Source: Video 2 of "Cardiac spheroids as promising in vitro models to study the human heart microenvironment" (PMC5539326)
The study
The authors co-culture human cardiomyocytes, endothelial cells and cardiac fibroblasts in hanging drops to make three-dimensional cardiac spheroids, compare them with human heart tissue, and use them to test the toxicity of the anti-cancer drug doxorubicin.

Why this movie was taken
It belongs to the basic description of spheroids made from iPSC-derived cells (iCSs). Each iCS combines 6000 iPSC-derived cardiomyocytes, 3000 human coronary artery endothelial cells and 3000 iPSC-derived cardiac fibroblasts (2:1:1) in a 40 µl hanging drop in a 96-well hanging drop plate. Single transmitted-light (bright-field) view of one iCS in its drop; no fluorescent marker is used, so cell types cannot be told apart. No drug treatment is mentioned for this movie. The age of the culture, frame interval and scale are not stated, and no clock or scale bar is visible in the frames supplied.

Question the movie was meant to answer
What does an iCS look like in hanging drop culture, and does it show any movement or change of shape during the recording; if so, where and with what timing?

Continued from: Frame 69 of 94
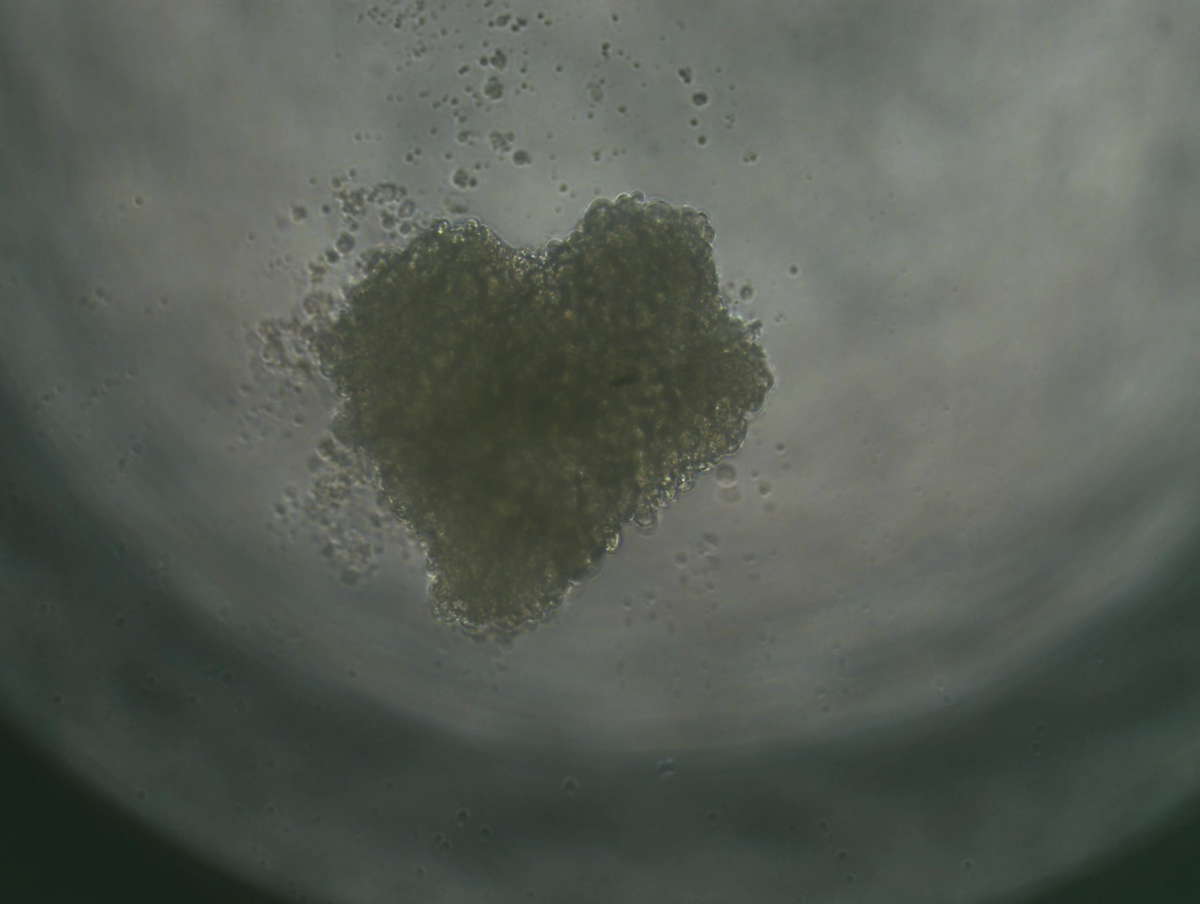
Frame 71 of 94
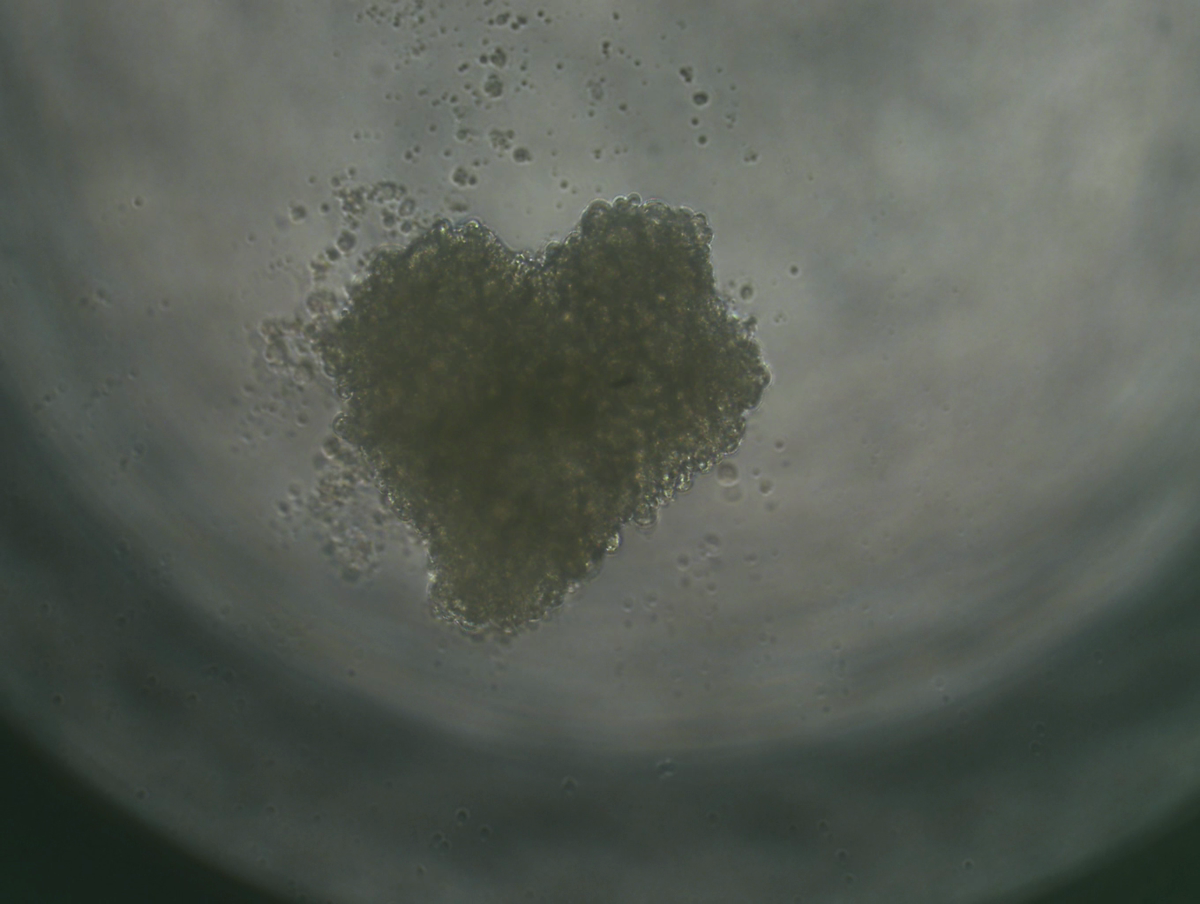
The spheroid relaxes from its fourth probable beat, following nearly the same course as the third. The top of the right lobe stays close to its outward position for one frame step, while the side of the left lobe and the right-hand tip already recover nearly half of theirs; all then move inward together with the dark inclusion, leaving about a fifth of the added width. The lower right rim barely moves. Loose cells above the cleft and beside that rim stay displaced for the first step and then shift away from the tissue. Their later return supports passive carriage by medium that the beating tissue draws back and forth.

Both recent twitches lasted about two frames, although the wait before the fourth was longer. The variation therefore seems to lie mainly in rest, probably in how quickly the cardiomyocytes depolarise toward threshold, rather than in calcium removal and cross-bridge detachment, though frames this coarse could hide small differences in twitch length.

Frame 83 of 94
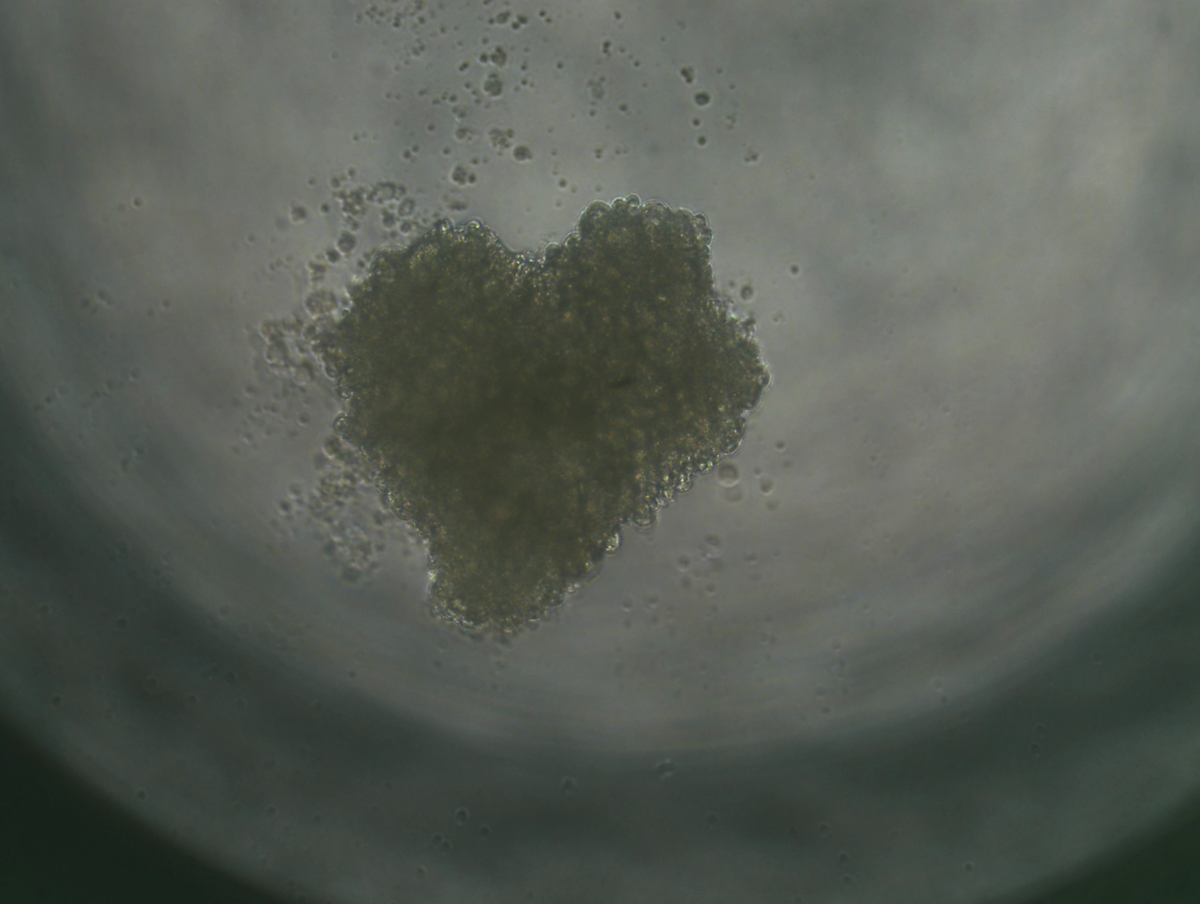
The spheroid rests after its fourth probable beat, and its cardiomyocytes are presumably relaxed and drifting back toward threshold. The right lobe, right-hand tip and side of the left lobe first creep inward through the small remainder of the excursion over about ten frames, then hold, as they did after the second and third beats. The cleft holds, and rounded cells along the top of the right lobe stay distinct, without the softening that went with earlier excursions.

The tissue returns to the same width as before the beat, so the slow tail is reversible: the matrix and non-muscle cells probably yield and recover within each cycle, with no visible compaction or lasting strain. Earlier intervals of about 14 to 20 frames put the next outward shift at about frames 83 to 89, so nothing is late yet. A beat beyond that window would favour progressive slowing; one inside it would fit ordinary variation in pacemaker timing.

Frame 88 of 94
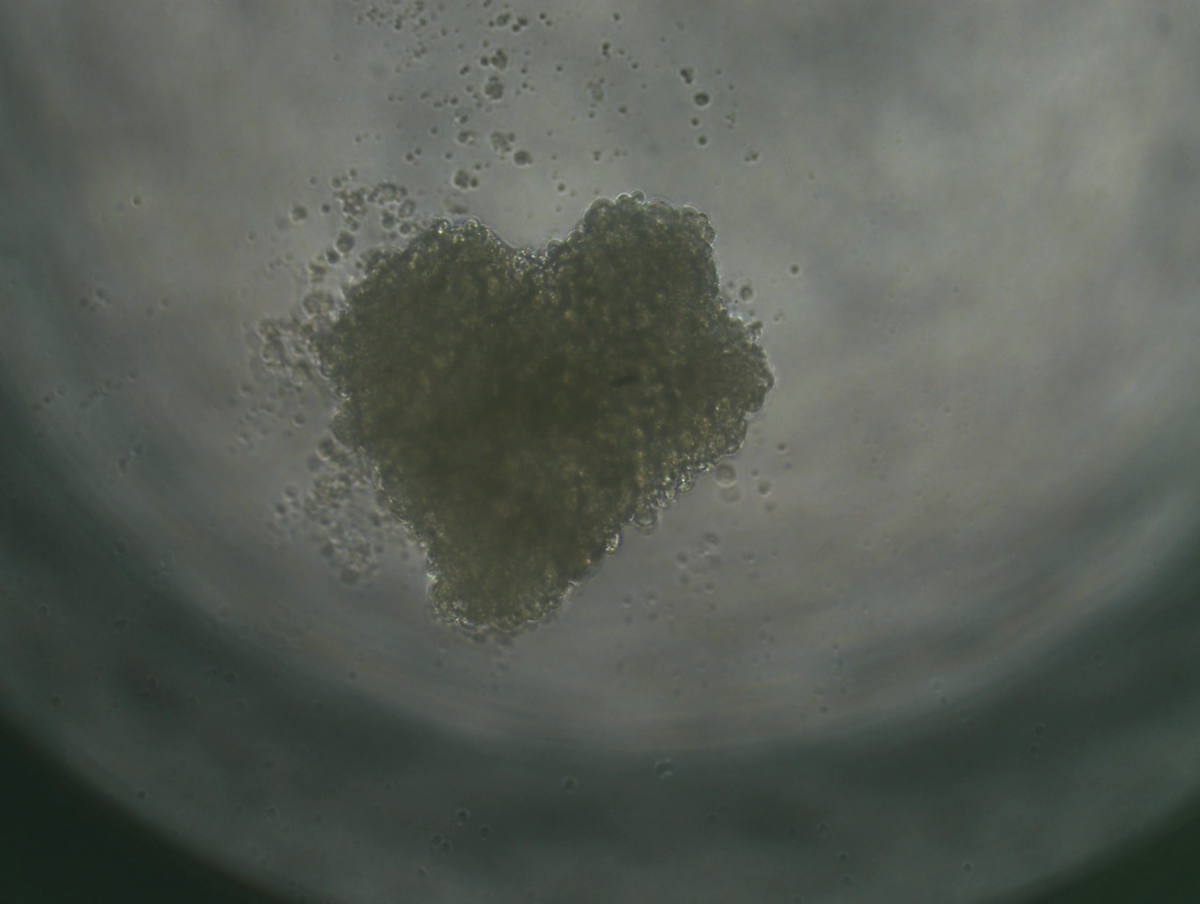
The spheroid makes its fifth probable beat, inside the predicted window. The tissue rests through frame 86. At frame 87 it begins to widen, by well under one percent, and its grain softens through both lobes, as at frame 15. In the next frame step the right lobe, the right-hand tip and the side of the left lobe move outward, making the tissue about 2.5% wider than at rest; the dark inclusion shifts toward the top of the right lobe, and the lower right rim barely moves. Loose cells above the cleft and beside that rim shift toward the tissue, as at frame 69, again consistent with medium displaced by the deforming tissue.

This beat comes about 19 frames after the fourth, following intervals of about 14 to 16, 17 to 19 and 20. The wait has not lengthened again, so continuous slowing is less likely; the cardiomyocytes could have settled to a slightly slower rate, or their pacemaker depolarisation may simply vary. Both sides start to move in the same frame, too quickly here to reveal a conduction path or pacemaker site. Relaxation has yet to be seen.

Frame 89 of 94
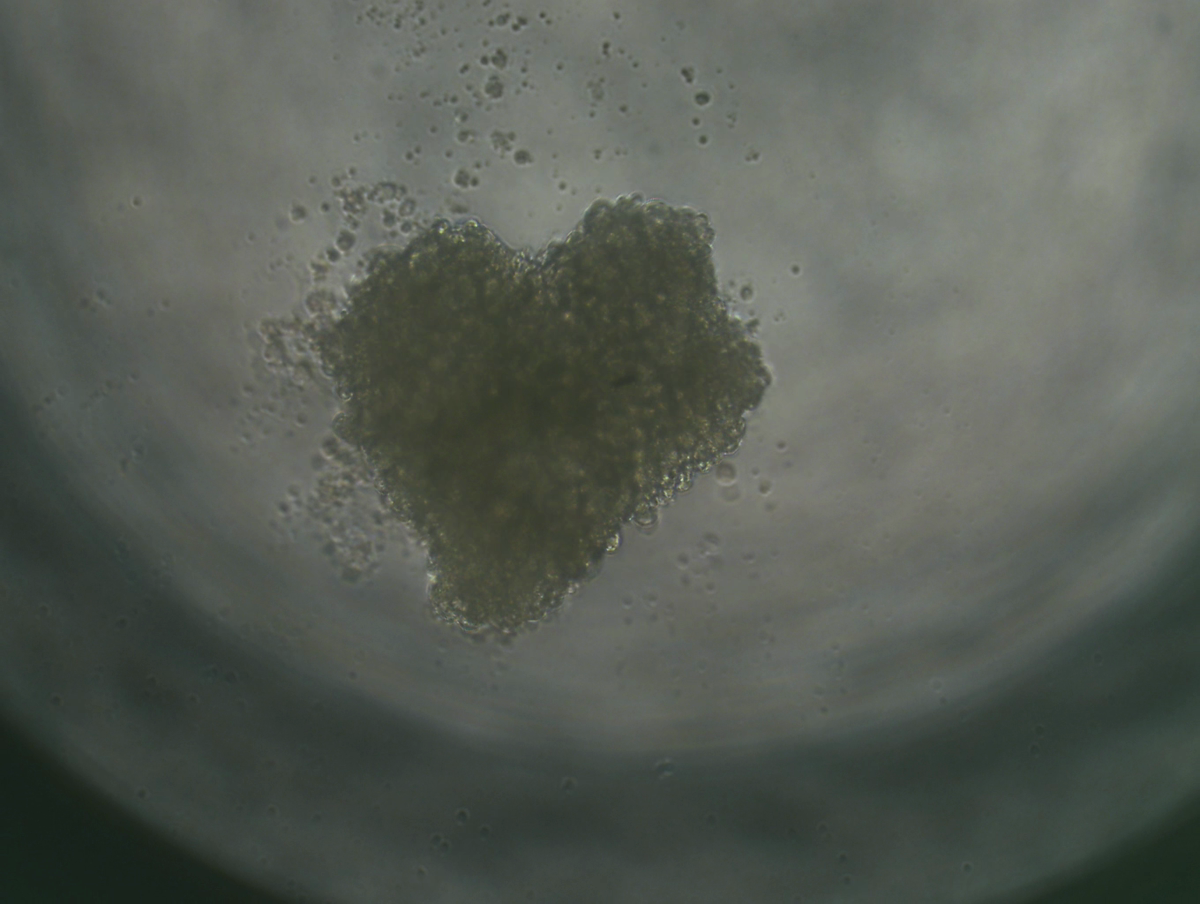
The spheroid is already relaxing from its fifth probable beat. In the single frame step after the full excursion, the right lobe, the right-hand tip and the side of the left lobe all draw back inward, recovering more than half of the added width. The side of the left lobe and the tip recover a larger share than the top of the right lobe, as in earlier beats. The large rounded cell on the lower right rim holds nearly still, and loose cells above the cleft lag behind. This reversal supports reading frame 88 as a beat.

In the third and fourth beats the right lobe stayed out for one frame step; here, as in the first, it reverses at once. The twitch need not be shorter: a contraction lasting only one or two frames will look longer or shorter depending on when the camera catches it. Probably cytosolic calcium is again falling, cross-bridges are detaching and stretched matrix and neighbouring cells are recoiling. Whether the resting outline is fully regained needs the next frames, since further inward movement followed the first reversal.

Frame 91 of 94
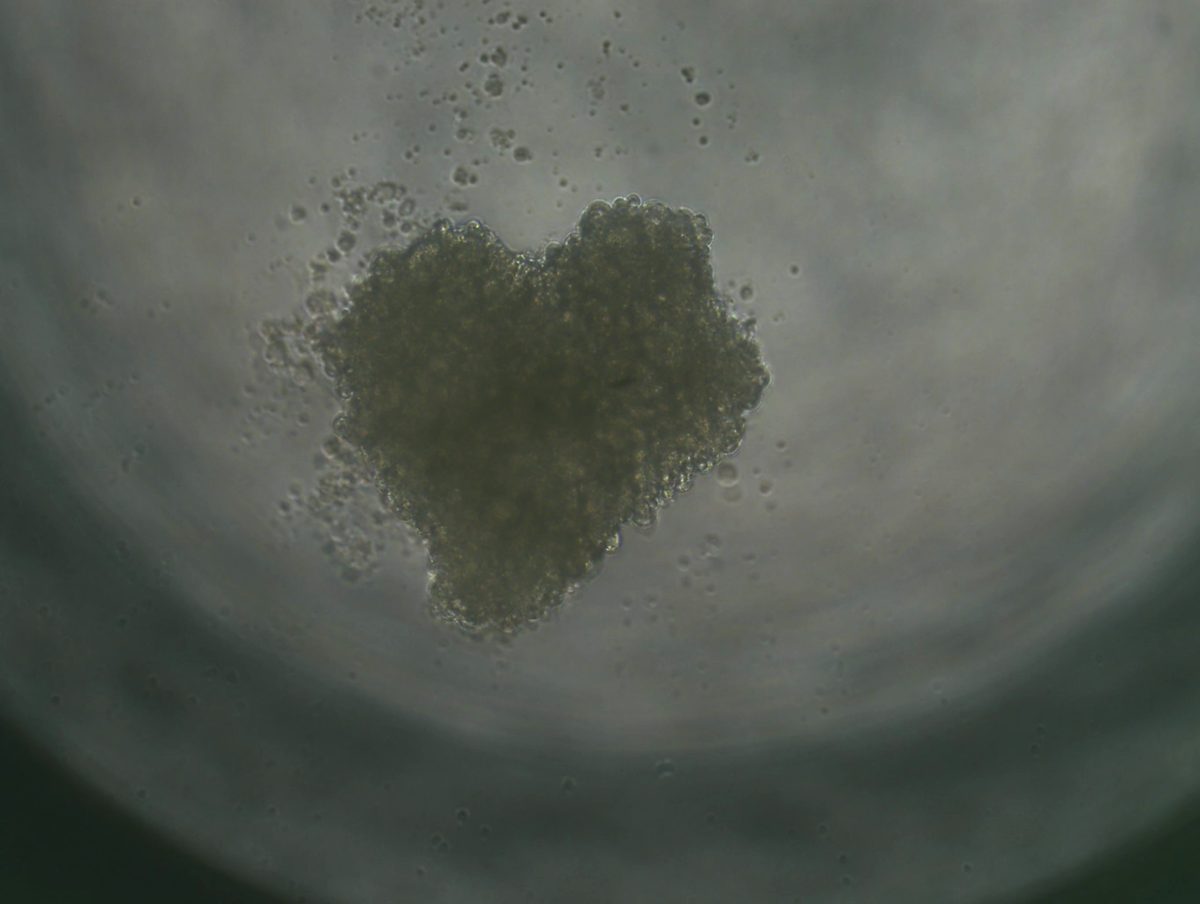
The spheroid has nearly finished relaxing from its fifth probable beat. The right lobe, right-hand tip, side of the left lobe and dark inclusion draw farther inward, mostly in the first frame step, and then slow, about a tenth of the excursion short of rest. The large rounded cell on the lower right rim barely moves. Loose cells above the cleft and beside that rim shift away from the tissue, as they did when the fourth beat ended, and rounded cells along the top of the right lobe become distinct again.

The reversal at frame 89 was therefore only partial, which gives no reason to think this twitch was shorter than the earlier ones. Probably calcium removal had let most cross-bridges detach, and elastic recoil is completing the return.

Five reversible cycles with the same two-sided pattern now point strongly to spontaneous cardiomyocyte beating, with no sign of progressive compaction. At intervals of 14 to 20 frames, a sixth beat would not be expected before the movie ends.

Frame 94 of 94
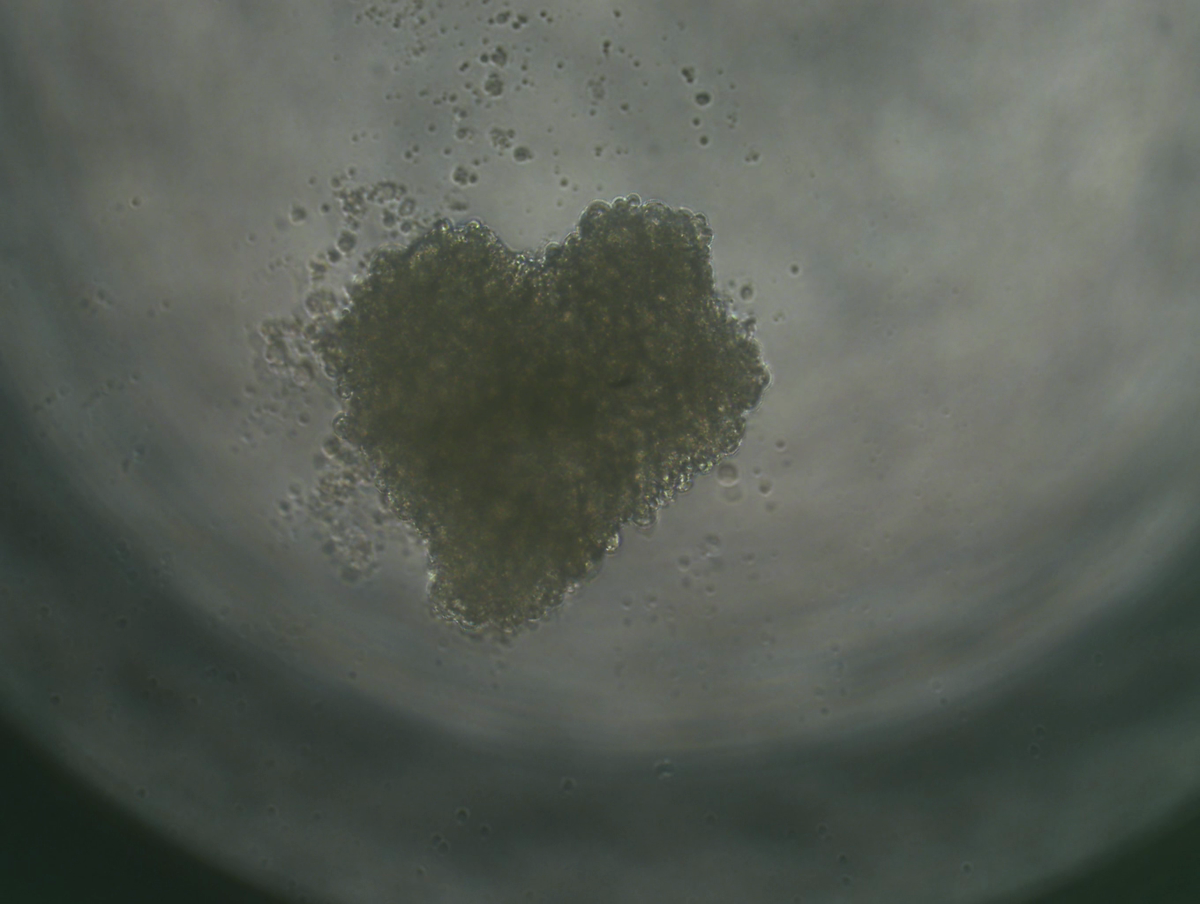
The spheroid ends the movie close to rest, with its cardiomyocytes presumably relaxed after the fifth probable beat. The right lobe, right-hand tip and side of the left lobe creep very slightly farther inward after frame 91, the slow tail seen after earlier beats, and rim cells otherwise hold their places. Relaxation is therefore almost, but not measurably quite, complete, and no sixth beat appears, as expected so soon after the last.

Across the recording, the tissue made five brief, reversible spreading movements, 14 to 20 frames apart, on both sides, while the lower right rim stayed nearly still; it kept its two lobes, cleft and tapering end. Spontaneous cardiomyocyte twitching, probably spread through gap junctions and opposed by elastic matrix and non-muscle cells, explains this best; compaction would leave a lasting change, and none is visible. The movie cannot show which cells start each beat, whether the still rim also contracts, or, without a known frame interval, the beating rate.

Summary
An iCS is a mixed tissue in which cardiomyocytes supply force and endothelial cells, fibroblasts and matrix probably add elastic load. This one is cohesive but not rounded: two lobes, a cleft and a tapering end persist from frame 1 to 94. Most of the time it rests. Five times it spreads outward on both sides at once, at the right lobe and right-hand tip and at the side of the left lobe, becoming 2 to 3% wider. The beats start at about frames 15, 31, 49, 68 and 87 and are at or near their fullest at frames 16, 31 to 32, 49 to 50, 69 and 88. Most of the return takes two to three frames, and a small remainder is recovered over about ten more. The intervals are roughly 16, 18, 20 and 19 frames.

Spontaneous cardiomyocyte twitching explains this best, and the authors' legend calls this a beating, heart-shaped iCS. Probably an action potential releases calcium, sarcomeres shorten, gap junctions spread excitation, and elastic recoil restores shape as calcium falls. Bright-field shows none of these molecular steps. No progressive compaction is visible.

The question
The movie answers this partly. It clearly shows the form: an opaque, heart-shaped aggregate with rounded rim cells, surrounded by loose cells. It also shows movement: both sides of the tissue and the nearby interior shift and return five times, the top of the left lobe moves less, and the lower right rim hardly moves. Frames 15 to 19, 31 to 34, 49 to 52, 68 to 72 and 87 to 91 show the cycles; frames 14, 45, 67 and 83 show rest. The timing is recurrent and somewhat variable, consistent with spontaneous beating. Without a frame interval or scale, beating rate and true displacement remain unknown, as do the contracting cells and the pacemaker site.

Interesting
1. The tissue spreads in the plane of view when it beats: its visible area grows by 2 to 3%. In the companion movie of a rounder iCS, most of the rim also shifts briefly outward at each of three beats. If volume is kept, the tissue must thin along the viewing axis, so shortening in depth, perhaps against the curved floor of the drop, could push the sides out. I am confident of the spread, not its cause; tilt or movement in depth could contribute. Side-view or volumetric imaging of the beat would test it.

2. The sides do not recover together. In all five beats the side of the left lobe and the right-hand tip return earlier than the top of the right lobe, and in the second and third the right lobe is still moving out as the left side comes back. Contraction may spread through the tissue, or the right lobe may be softer and lag passively. The pattern is repeatable, the cause open. Faster calcium imaging with displacement mapping, then troponin and connexin-43 staining, would separate these.

3. Relaxation has a fast phase and a slow tail of about ten frames, as expected of a viscoelastic tissue but also of a slow last phase of calcium removal. Comparing spheroids with and without fibroblasts, alongside calcium imaging, would distinguish them. Slow drift should not be read as a lasting shape change: over roughly the first 35 frames tissue and loose cells shift the same way by about half a percent of the tissue's width, probably the drop or stage settling. Afterwards the tissue's resting position is nearly fixed, while loose cells above it drift on very slightly.

